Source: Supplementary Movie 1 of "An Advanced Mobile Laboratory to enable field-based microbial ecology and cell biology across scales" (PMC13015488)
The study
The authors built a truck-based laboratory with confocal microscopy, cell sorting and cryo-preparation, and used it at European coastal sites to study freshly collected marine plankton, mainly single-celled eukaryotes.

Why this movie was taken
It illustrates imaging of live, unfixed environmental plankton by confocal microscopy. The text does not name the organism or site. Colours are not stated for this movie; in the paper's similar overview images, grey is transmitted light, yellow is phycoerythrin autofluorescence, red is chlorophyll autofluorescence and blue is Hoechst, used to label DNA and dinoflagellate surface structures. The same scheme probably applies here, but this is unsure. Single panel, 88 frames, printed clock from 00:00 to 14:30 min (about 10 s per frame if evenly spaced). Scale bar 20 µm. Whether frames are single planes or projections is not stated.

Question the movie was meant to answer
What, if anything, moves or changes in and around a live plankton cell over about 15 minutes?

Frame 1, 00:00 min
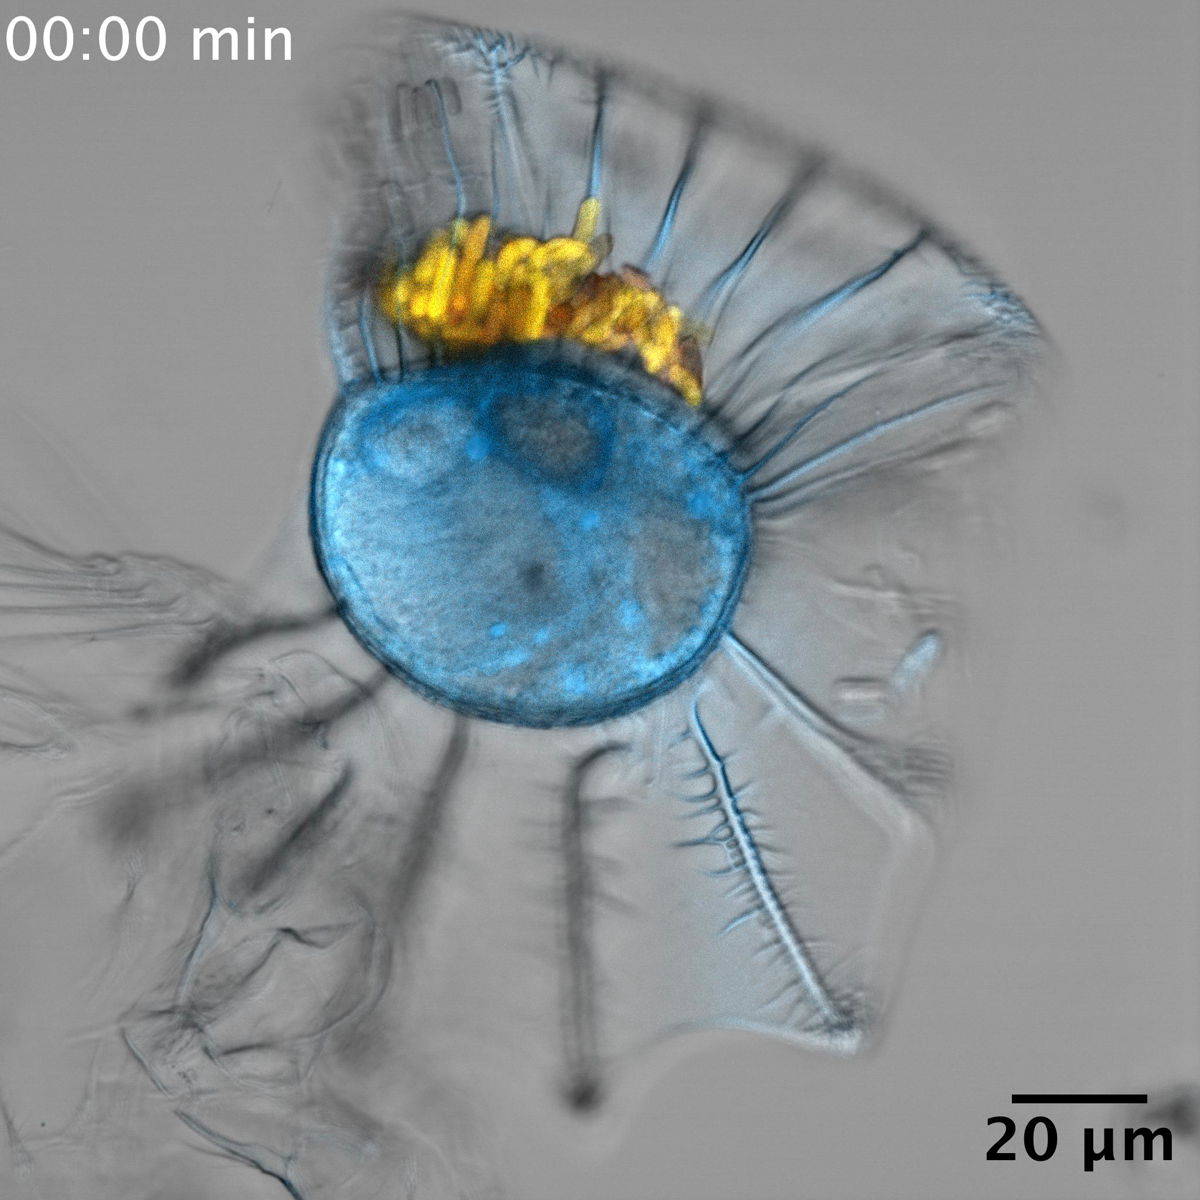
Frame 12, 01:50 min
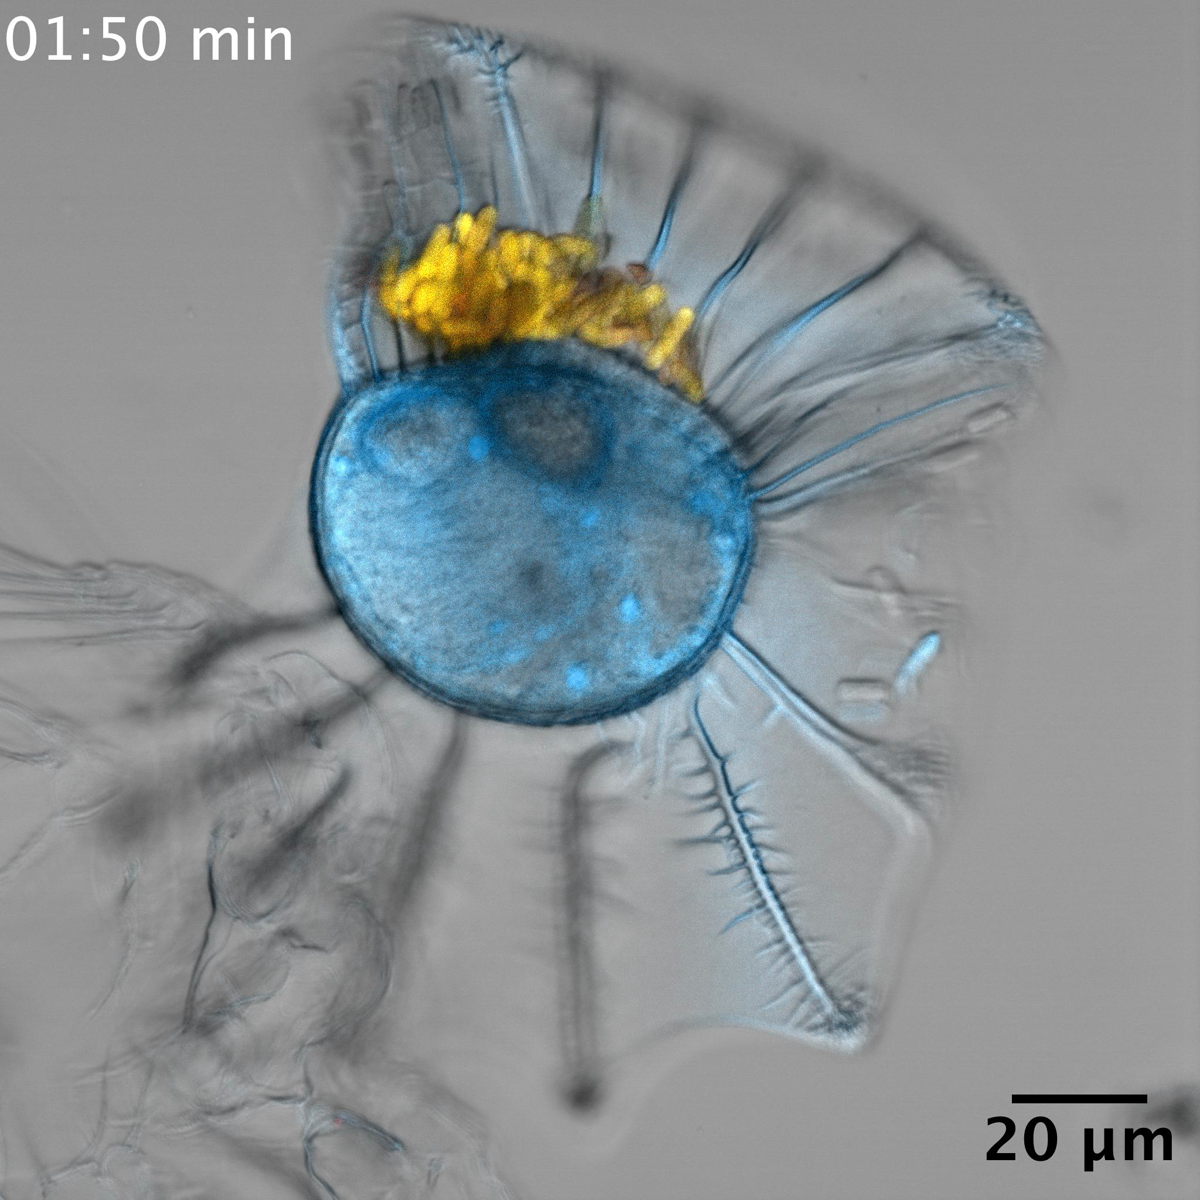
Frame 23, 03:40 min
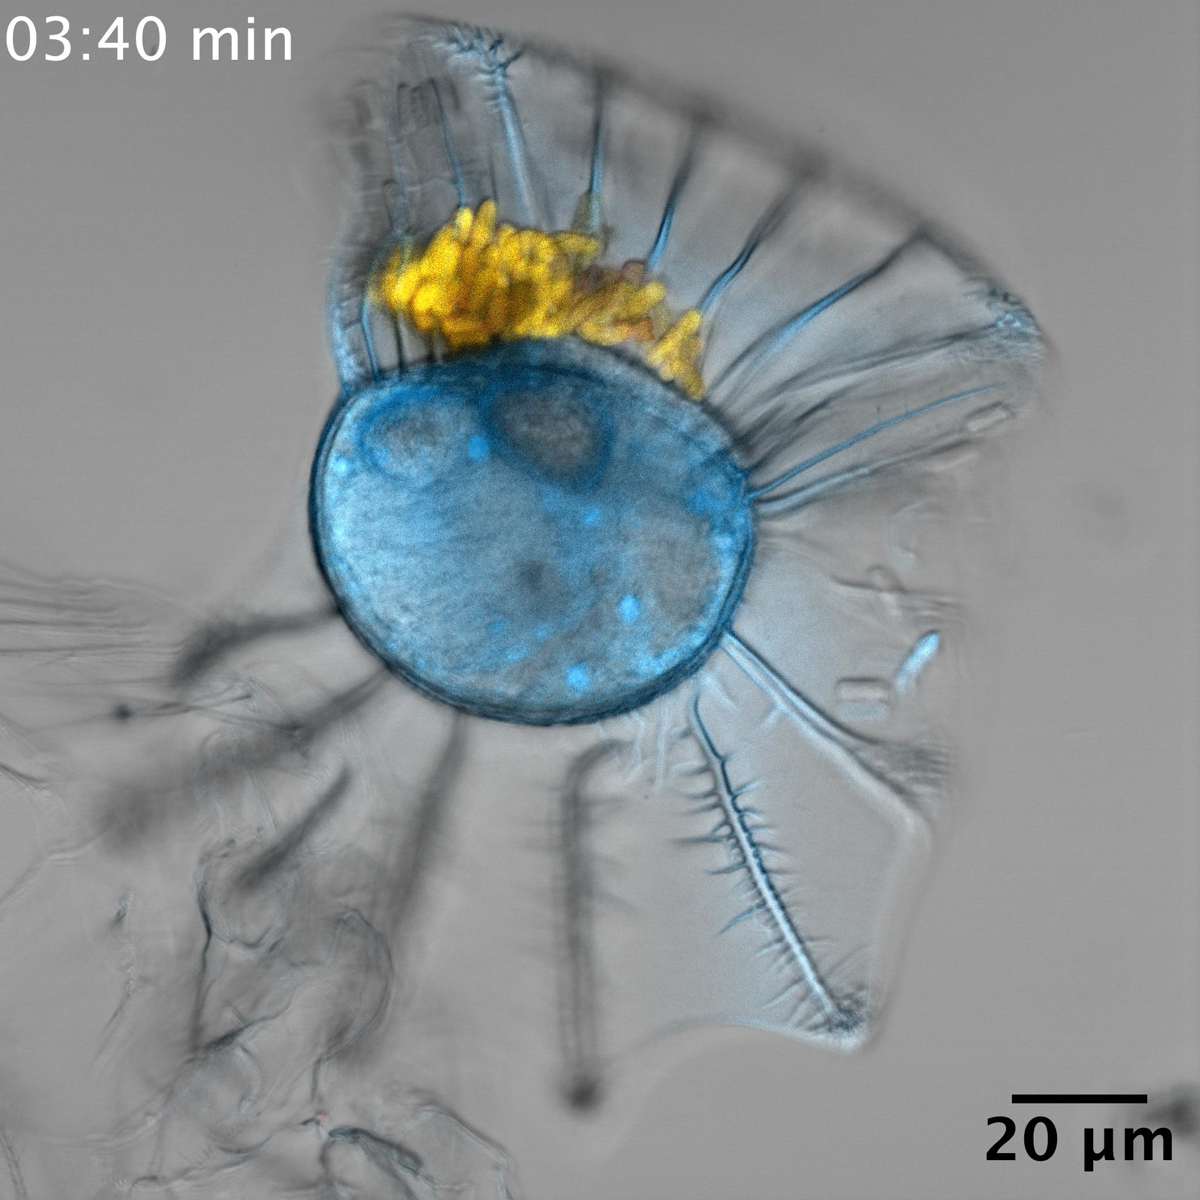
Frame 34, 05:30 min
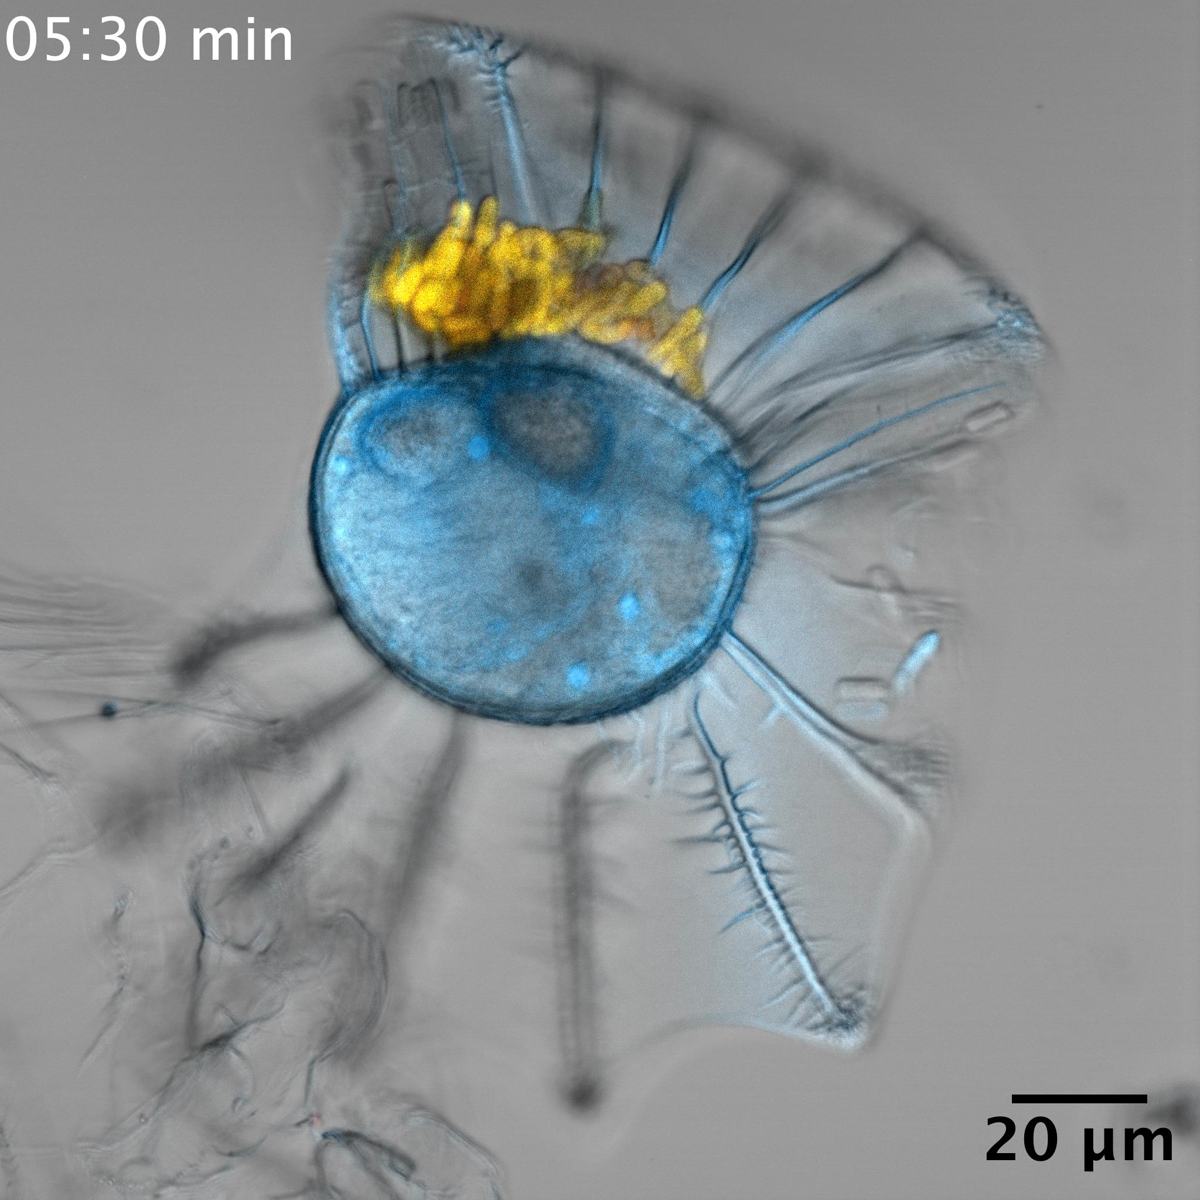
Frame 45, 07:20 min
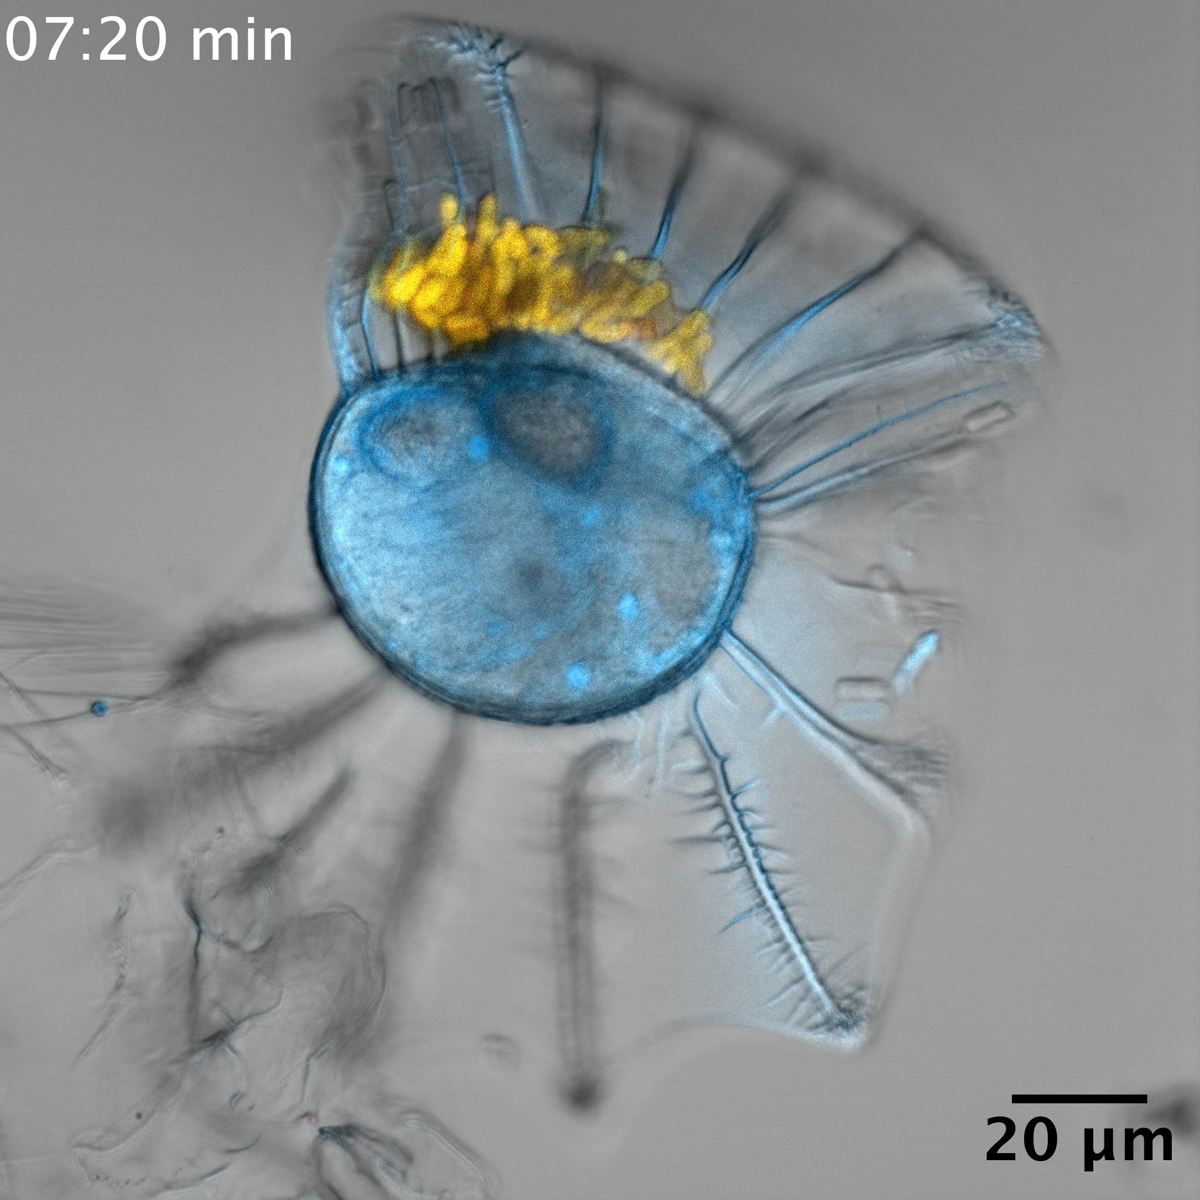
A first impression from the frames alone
Symbionts rearrange in the crown chamber for the whole movie while the host body stays fixed. Seen: parallel rods at the start become a wedge at the far end by about 03:40. Upright rods become distinct and lean from about 05:30 to 09:30, and by the end the band is a compact, knobbly mass whose far end lies slightly farther out from the girdle. The host outline, compartments and bright bodies barely move. Known: dinophysoid symbionts are extracellular and the chamber opens to the sea. Inference: the rods are loosely packed and can be stirred, which matters for how evenly they get light and nutrients and how they might be shed or eaten. The cause could be local flow, tilt, a flagellum too fast to resolve, or symbiont motility. Early changes are confounded by depth change.

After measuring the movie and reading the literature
Packed symbionts seem to creep beside host ribs
In one live plankton cell filmed for 14 minutes, the yellow-glowing rod-shaped symbionts packed in its collar appear to shift slowly by 1-3 micrometres, and at least one slides past a host rib and a neighbouring rod that both stay put.

The decisive test, depth stacks registered to the ribs, cannot be run here, and there is one cell with no repeat or control. The host looks like an Ornithocercus-type dinoflagellate (my identification). Comparable rods in Ornithocercus are cyanobacteria outside the cell, in a chamber open to the sea.

The visible rearrangement is confirmed, but its opening is confounded: until about frame 13 the spine, girdle, organelles and ribs change too, so focus or tilt is shifting. After that, the left rods change more than every host region in 5 of 5 intervals: 8-26 times the chamber ribs beside them, but only 1.8-8.5 times the upper ribs. Six of 6 tracked symbiont patches travel 1.5-3 µm, while 5 of 9 host landmarks travel under 0.3 µm. The best single case is 1 of 2 adjacent upright rods: it shifts 2.7 µm across a rib between frames 27 and 43 while rib and neighbour hold position. By frames 53-57 the signal is partly back, either a return or another rod entering the section.

Several measurements count against. Four of 9 host landmarks move 0.45-1.60 µm, some outward with the rods. A loose fragment outside the crown moves 2 µm. The far end clearly exceeds the host only in frames 13-25; its rod leans 20° in all but only about 8° after the settling period, and later the cluster keeps its pattern, moves 1.5 µm as a unit and fades. The reader's late 'knobbly mass' there is therefore not further shuffling.

I favour a packed bed of rods creeping slowly, at about 70%, over focus or tilt alone (18%) or flexing lists carrying the rods (12%). The rods do not look freely loose: short-time movement is over a hundredfold below my estimate for free rods, yet persistent over minutes. What pushes them is untested: flow, settling, list flexing or imaging damage. Symbiont motility is less likely because two sequenced dinophysoid symbionts lack motility protein genes, but these symbionts are unidentified. Consequences for light, nutrients, shedding or grazing are untested.

The source paper cites the movie only for behavioural observation, and none of Figures 1-5 shows this experiment; its supplementary figures were not available. My searches found no time-lapse of such symbionts. The nearest paper, PMC11150560, infers from genomes that they stay stationary in the chamber; what is left as new is a measured shift within the chamber, in one cell. Movement of loose extracellular cells is not in itself surprising, so interest is moderate.

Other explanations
(a) Focus drift or tilt only, including different rods fading in and out of the section: about 18%. For: it occurs in frames 1-12; top-right background falls 149 to 122; upper-rib contrast falls 11.3 to 6.6; the crossing rod's return by frames 53-57 could be a second rod. Against: spine, girdle, chamber ribs and organelles stay put after frame 13; 1 of 2 neighbouring rods moves and the other does not.
(b) Crown lists flex and carry the rods: about 12% as the main cause, plausible part-cause at the far end. For: rib patches move 0.88 and 1.60 µm outward and the far cluster moves as a unit. Against: chamber ribs beside the left rods move 0.15 µm, and one rod crosses a rib. The 1.60 µm patch includes a yellow rod, so it is not a clean rib measure.
Within the 70% for real creep, driver unresolved:
(c) Symbiont gliding: less likely, because two sequenced dinophysoid symbionts lack bacterial motility protein genes; but this cell's symbionts are unidentified.
(d) Free Brownian motion: disfavoured by the low short-time MSD (comparison is my estimate).
(e) Flow from flagellum, convection or evaporation, or settling: untested; the moving loose fragment (1.97 µm) is compatible with flow or with tilt.
(f) Damage from Hoechst, immobilisation or laser: not excluded, no control.

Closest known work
PMC11150560 (opened) is nearest: the Ornithocercus chamber is extracellular and open enough for a cyanobacterium 'to easily move in and out'; lack of motility protein genes in two symbionts supports their being 'stationary within the chambers throughout their life cycle'. Same kind of chamber; genomic inference, no live tracking in the passages read. PMC8097063 (opened): live Ornithocercus micrographs with rods of 8.38 x 4.06 µm in the chamber and one escaped rod; same arrangement, no tracking over time in the passages read. Left as new: a measured minute-scale shift of rods relative to host ribs in one cell. It does not contradict 'stationary' in the sense of confined. Lucas 1991 and Foster 2006 were seen only as citations and not opened, so older live descriptions may exist.

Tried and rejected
Unfiltered phase correlation failed on ribs (false 150-px shifts from the illumination gradient), so band-passed local tracking was used. Yellow-area centroids rejected (fading and threshold bias). End-to-end frame 13-85 rod decorrelations (0.66-1.17) not used: displacement, fading and changing illumination inflate them, and host ribs also reach 0.40-0.45 there. First decorrelation script crashed; rerun as a check. Rod angle after frame 20 rejected because a second rod merges. Late far-end 'shuffling' rejected: pattern kept at r 0.96. My first wording, that rods change tens of times more than the host, was narrowed because upper ribs change too. Other two movies cannot test repetition.

